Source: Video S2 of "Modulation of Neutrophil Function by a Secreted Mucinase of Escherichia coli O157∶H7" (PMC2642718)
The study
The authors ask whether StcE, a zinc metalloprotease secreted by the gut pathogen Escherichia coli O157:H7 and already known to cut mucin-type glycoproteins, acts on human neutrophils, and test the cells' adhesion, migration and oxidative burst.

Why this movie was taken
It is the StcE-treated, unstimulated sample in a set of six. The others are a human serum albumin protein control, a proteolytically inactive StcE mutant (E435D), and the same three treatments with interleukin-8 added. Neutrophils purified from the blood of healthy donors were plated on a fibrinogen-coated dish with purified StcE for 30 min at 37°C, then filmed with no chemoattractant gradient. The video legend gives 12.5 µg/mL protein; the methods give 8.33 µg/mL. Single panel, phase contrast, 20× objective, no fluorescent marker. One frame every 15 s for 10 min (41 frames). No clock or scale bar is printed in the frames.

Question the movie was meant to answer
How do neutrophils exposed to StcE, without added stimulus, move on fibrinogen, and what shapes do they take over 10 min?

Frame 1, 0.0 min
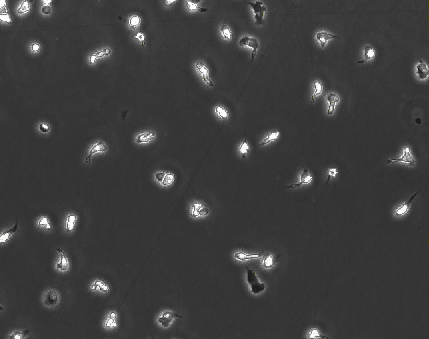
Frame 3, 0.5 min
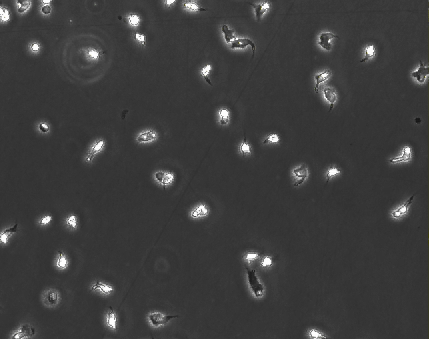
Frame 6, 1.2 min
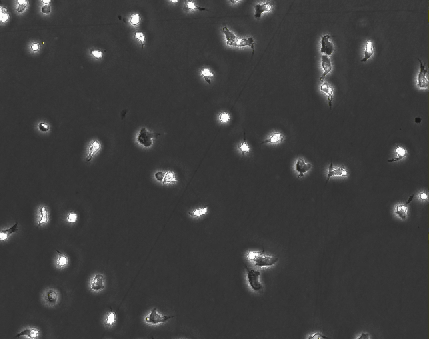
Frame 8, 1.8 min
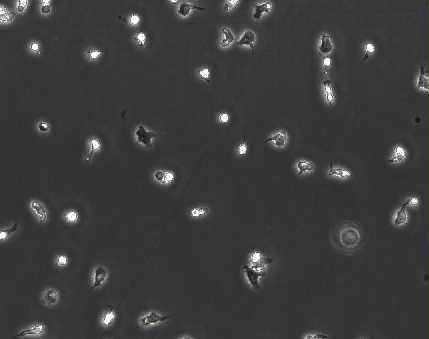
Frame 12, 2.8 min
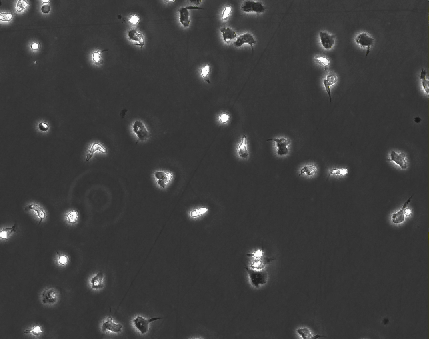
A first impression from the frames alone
One cell returns its tail tip to nearly the same dish site throughout the movie. Seen: the strand on this cell's left side ends at almost the same place at 0.0-1.8, 3.0, 5.0, 6.2, 7.2 and 10.0 min. Meanwhile the body goes from triangle to ball to flat sheet to narrow column with a crossbar-like rear. Between these times the strand shortens, so it looks absorbed and replaced. Inference: some tails counted as released may never have let go. A retraction fibre too thin for 20x phase could persist and be refilled by cytoplasm. Tethering would then last minutes even where tails seem to cycle, and low net travel would follow. The same site could instead be a sticky patch that the cell re-binds.

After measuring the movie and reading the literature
A white blood cell tethered for ten minutes
One toxin-treated human neutrophil keeps the tip of its tail at nearly the same spot on the dish for the whole 10 minutes while its body changes shape and swings around that spot; the tail is seen in most or almost all frames, so it looks tethered rather than letting go and coming back.

A neutrophil moves by pushing out a front and pulling in its rear. If the rear stays stuck, the tail stretches and the cell goes nowhere. The first reader saw one StcE-treated cell whose tail tip kept reappearing at one place, and suggested that tails which seem to be released may never have let go.

What could not be tested comes first: phase contrast does not show contact, so unbroken adhesion is inferred, and nothing here shows that StcE causes it.

The observation holds. After correcting a 1-2 pixel drift, the tip was found in 40 of 41 frames by a lenient test, spread 0.74 px across the strand and 2.8 px along it; a stricter test finds the strand in 31 frames spanning the whole movie. Meanwhile the body moved 17 px vertically and the tail swung around it. Random tail angles, or the cell's own tail vectors shuffled in time, never gave so tight a cluster in 5,000 draws. It is not a scratch: the bare dish shows no line there once the cell has drawn back.

The story needs correcting. The tail is not absorbed and replaced; it looks lost mainly when the body spreads up to its tip. An invisible fibre is not needed, though the paper's finer stills show tails thinning to very fine strands. Against a perfectly fixed anchor, the tip creeps about 4 px along its axis, and weak frames leave room for a brief slip.

It is not universal. Of 6 tailed cells followed, 3 keep a tip site and 3 slide or relocate. A wider search found clear tail strands at 5 of 12 viewed sites in this movie, none at the single site in each albumin movie, and one in the inactive mutant with IL-8. That search also catches debris and texture, many E435D sites were not viewed, and albumin cells roam, so treatments cannot be ranked.

The biology is largely known. The source paper concludes that StcE-treated cells fail to release the uropod and form long tails (Fig. 6). The nearest other paper describes kinase-inhibited neutrophils whose thin rear membrane 'remains tightly anchored' and elongates. What is left as new is a measured tether site lasting at least 10 min through several changes of shape: a useful illustration and a caution when counting tail releases, not a new mechanism.

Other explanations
1. Sub-resolution retraction fibre refilled by cytoplasm (first reader). About 0.12 as a needed explanation. For: Fig. 6A, in finer pixels, shows StcE tails thinning to a very fine strand. Against: the strand is visible in most or nearly all frames, so there is no long gap to bridge.
2. Release, then re-binding of a sticky patch. About 0.1. For: frames 32-33 and 38-39 are weak and 10 frames fail the strict test. Against: the strand's line stays within about 1 px across.
3. Scratch or debris on the dish. Under 0.03 for the named cell. Against: with the body withdrawn (frames 33-40) the bare dish at x 386-391 shows no line and the strand's slope changes. This check was not made as fully for the second cell.
4. Stage drift or coincidence. Under 0.01: drift corrected, both shuffles exceeded.

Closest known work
Nearest: PMC3808352 (opened, passages) describes MLCK-inhibited neutrophils in which 'a thin region of non-retractable membrane at the uropod remains tightly anchored to the substratum and often became elongated' as a new leading edge extended. Same picture; differs in cause, and no tip positions in the passages read.
PMC2642718 (source, opened): defective rear release and long tails; does not follow single tips.
PMC9630475 (opened, passages): H. pylori-infected neutrophils with a uropod retraction defect and retraction fibres trailing long distances; different bacterium, chemotactic gradient.
PMC10431918 (opened, passages): CD31-deficient neutrophils with longer uropods and poor detachment.
PMC13694715 (GPR84; search result only, not opened): uropod de-adhesion in extravasation.
Left as new: a measured 10-min tip site through several shape changes, and the caution that overrun tails can be miscounted as released.

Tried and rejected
A Hessian ridge detector with a faulty background threshold found the strand in only 11 frames; replaced. A per-movie count of long-lived dark pixels is dominated by debris and flat stationary cells; not used. A population tip detector misses the named and second cells, so it fails its positive control; its treatment differences are not claimed, only its direct hit on the left-edge cell (28 frames within 4 px, spanning the movie). The replacement line search passes its controls but also catches debris, round cells and texture, so raw site counts are not compared between treatments. The automatic search for the second arm failed. 'All tails are fixed' is rejected.

